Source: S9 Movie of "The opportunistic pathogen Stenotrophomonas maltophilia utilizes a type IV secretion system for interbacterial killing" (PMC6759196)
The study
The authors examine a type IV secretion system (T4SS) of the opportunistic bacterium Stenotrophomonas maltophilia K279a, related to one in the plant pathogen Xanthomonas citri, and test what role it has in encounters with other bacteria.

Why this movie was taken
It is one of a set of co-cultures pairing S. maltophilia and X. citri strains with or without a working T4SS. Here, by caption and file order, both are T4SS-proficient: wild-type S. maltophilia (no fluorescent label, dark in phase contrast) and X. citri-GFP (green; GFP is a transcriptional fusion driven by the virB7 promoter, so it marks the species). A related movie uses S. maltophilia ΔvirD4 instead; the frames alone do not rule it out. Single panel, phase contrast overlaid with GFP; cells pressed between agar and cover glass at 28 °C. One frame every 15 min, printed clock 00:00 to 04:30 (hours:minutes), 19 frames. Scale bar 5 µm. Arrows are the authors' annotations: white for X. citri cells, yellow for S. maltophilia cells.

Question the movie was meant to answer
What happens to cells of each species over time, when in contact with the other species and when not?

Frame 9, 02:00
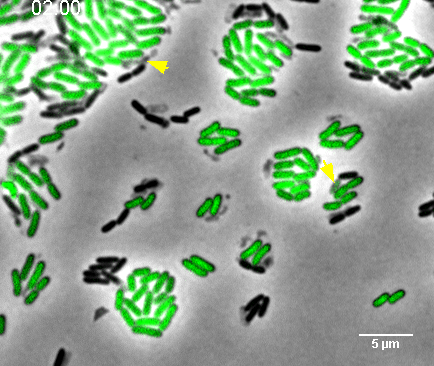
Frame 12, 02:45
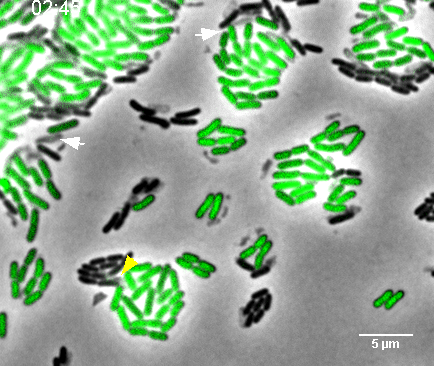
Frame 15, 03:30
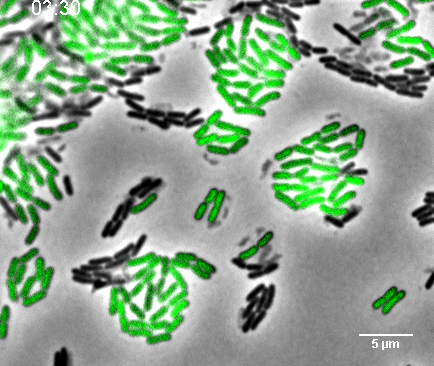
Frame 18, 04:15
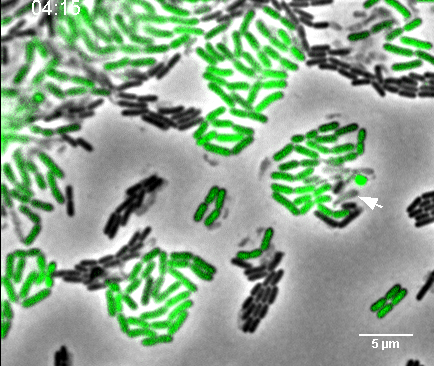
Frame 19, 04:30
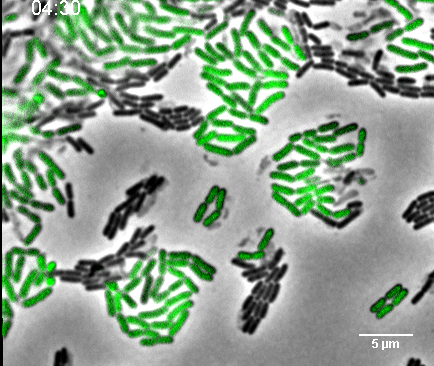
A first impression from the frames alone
Dense S. maltophilia-like rods appear in newly opened gaps within one interval. Seen: a dense, GFP-negative rod lies among fresh X. citri ghosts at 03:15 with no clear predecessor there. In the left gap, another dense rod is present at 03:45 beside older rods, without an obvious parent at 03:30, and appears as two rods by 04:00. Growth alone moves most other cells more gradually. Inference: S. maltophilia may slide or move into space freed by killing, helping a breach spread. Passive squeezing, or a cell rising from another layer, could look the same. At 03:15 the rod could even be a X. citri that lost GFP but stayed dense.

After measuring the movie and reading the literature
Killer cells turn up suddenly in gaps
Late in a duel between two bacterial species, five rods of one species turn up within 15 minutes at places where growth alone could not have put them, but only two of the five landed where rival cells had died, and the frames cannot show what moved them.

What moved these rods could not be tested: the frames are 15 minutes apart, in one focal plane, with no motility mutants. What can be checked is whether the rods really appear, what they are, and whether killing explains where they land.

They do appear. A detector for dense, unlabelled rods with little overlap with any earlier dense rod found both of the reader's events, at three of three thresholds, and three more at two of three; all five fall between 03:15 and 04:30. One of the five, at (316,22), may be the first rod moving on. The first lies a median 1.8 µm from any earlier dense pixel, the second 1 µm, while rods typically lengthen 0.2 µm per interval. Drift is negligible. The first rod lacks GFP, is narrow, darkens and starts to divide, so it is a living S. maltophilia cell and not a dying X. citri.

The idea that S. maltophilia enters space freed by killing holds for few. Two of five landed where X. citri had recently been green. The other three, including the second event, did not. Whether the newcomers spread the breach was not measured.

Crowding is the most likely setting. All five occur when cells cover at least 26.4% of the field. S6, S7 and S8 never exceed 15.2, 20.3 and 24.0%, and the same detector found no events there while recovering at least 90% of spiked-in rods. S6 includes lysis, so killing alone did not suffice. This is a correlation between few movies.

Two measurements go against a simple push by neighbours. Local S. maltophilia density was unusually high at only two of five sites, and the dense area around the two original events did not fall, so no nearby donor is seen to go missing. For (171,61) and (316,22) it fell by about one rod, as a local move predicts. An arrow covers pixels beside the first site at 03:00. I therefore give sideways displacement by crowding 45%, active motility 28% and arrival from another layer 20%. Linked rods barely move in any of these movies, but that baseline excludes long jumps.

The paper reports lysis; Fig 2E ends at 1:45. The nearest work opened, PMC11482024, shows with engineered P. aeruginosa that motility helps contact weapons past disabled cells. PMC7274471 shows fast lysis removing such barriers. What remains new is a small set of unexplained relocations.

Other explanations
1. Active motility (pili or flagella), about 28%. For: A shifts about 2 µm near its own axis; A and B have no missing neighbour, as expected of a cell from further off; K279a carries type IV pilus genes. Against: linked rods barely move here and in S6-S8 (medians 0.04-0.10 µm per 15 min, a check, truncated); no track.
2. Arrival from another focal layer, about 20%. For: no local dense area lost at A or B; rods overlap near B, and the rod at (75,120) fades between frames 14 and 15. Against: no out-of-focus shadow over A's site in frame 13; no z-stack, so not testable.
3. X. citri that lost GFP, under 3% for A. Against: GFP, division, orientation. For B, the site was never green; its own lineage was not traced.
4. Growth in place, under 2%.
5. Drift, repeated frame or threshold artefact, under 2%.

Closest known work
PMC11482024 (opened), nearest: models and P. aeruginosa experiments in which twitching lets contact-weapon users mix, get past corpse barriers and switch targets. Same: attackers reaching beyond disabled cells. Differs: species, weapon (CDI), and motility tested with engineered strains.
PMC7274471 (opened): fast lysis of victims removes a corpse barrier to T6SS killing. Differs: Acinetobacter against E. coli; no single-rod relocation in the passages read.
PMC6984648 (opened): twitching varies by S. maltophilia strain; K279a examined in silico only. No competition.
PMC8460266, PMC8389850, PMC8262851 (abstract openings only): Myxococcus prey invasion, X. citri twitching, S. maltophilia T4SS killing of P. aeruginosa.
Left as new: only the sight of S. maltophilia rods relocating 1-2 µm between frames during a T4SS duel. Six searches returned no paper describing it.

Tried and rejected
GFP-loss X. citri as A. Drift or repeated frames. Growth in place. Threshold choice and detector blindness. A general link to killed space: 2 of 5 only. A generally dense neighbourhood: 2 of 5 above the 90th percentile. A missing donor beside A or B: not found. S1 and S2: not interpretable. My first version said every flagged rod lay beside a dense band and gave the passive account 60%; a check did not support that and both were cut.

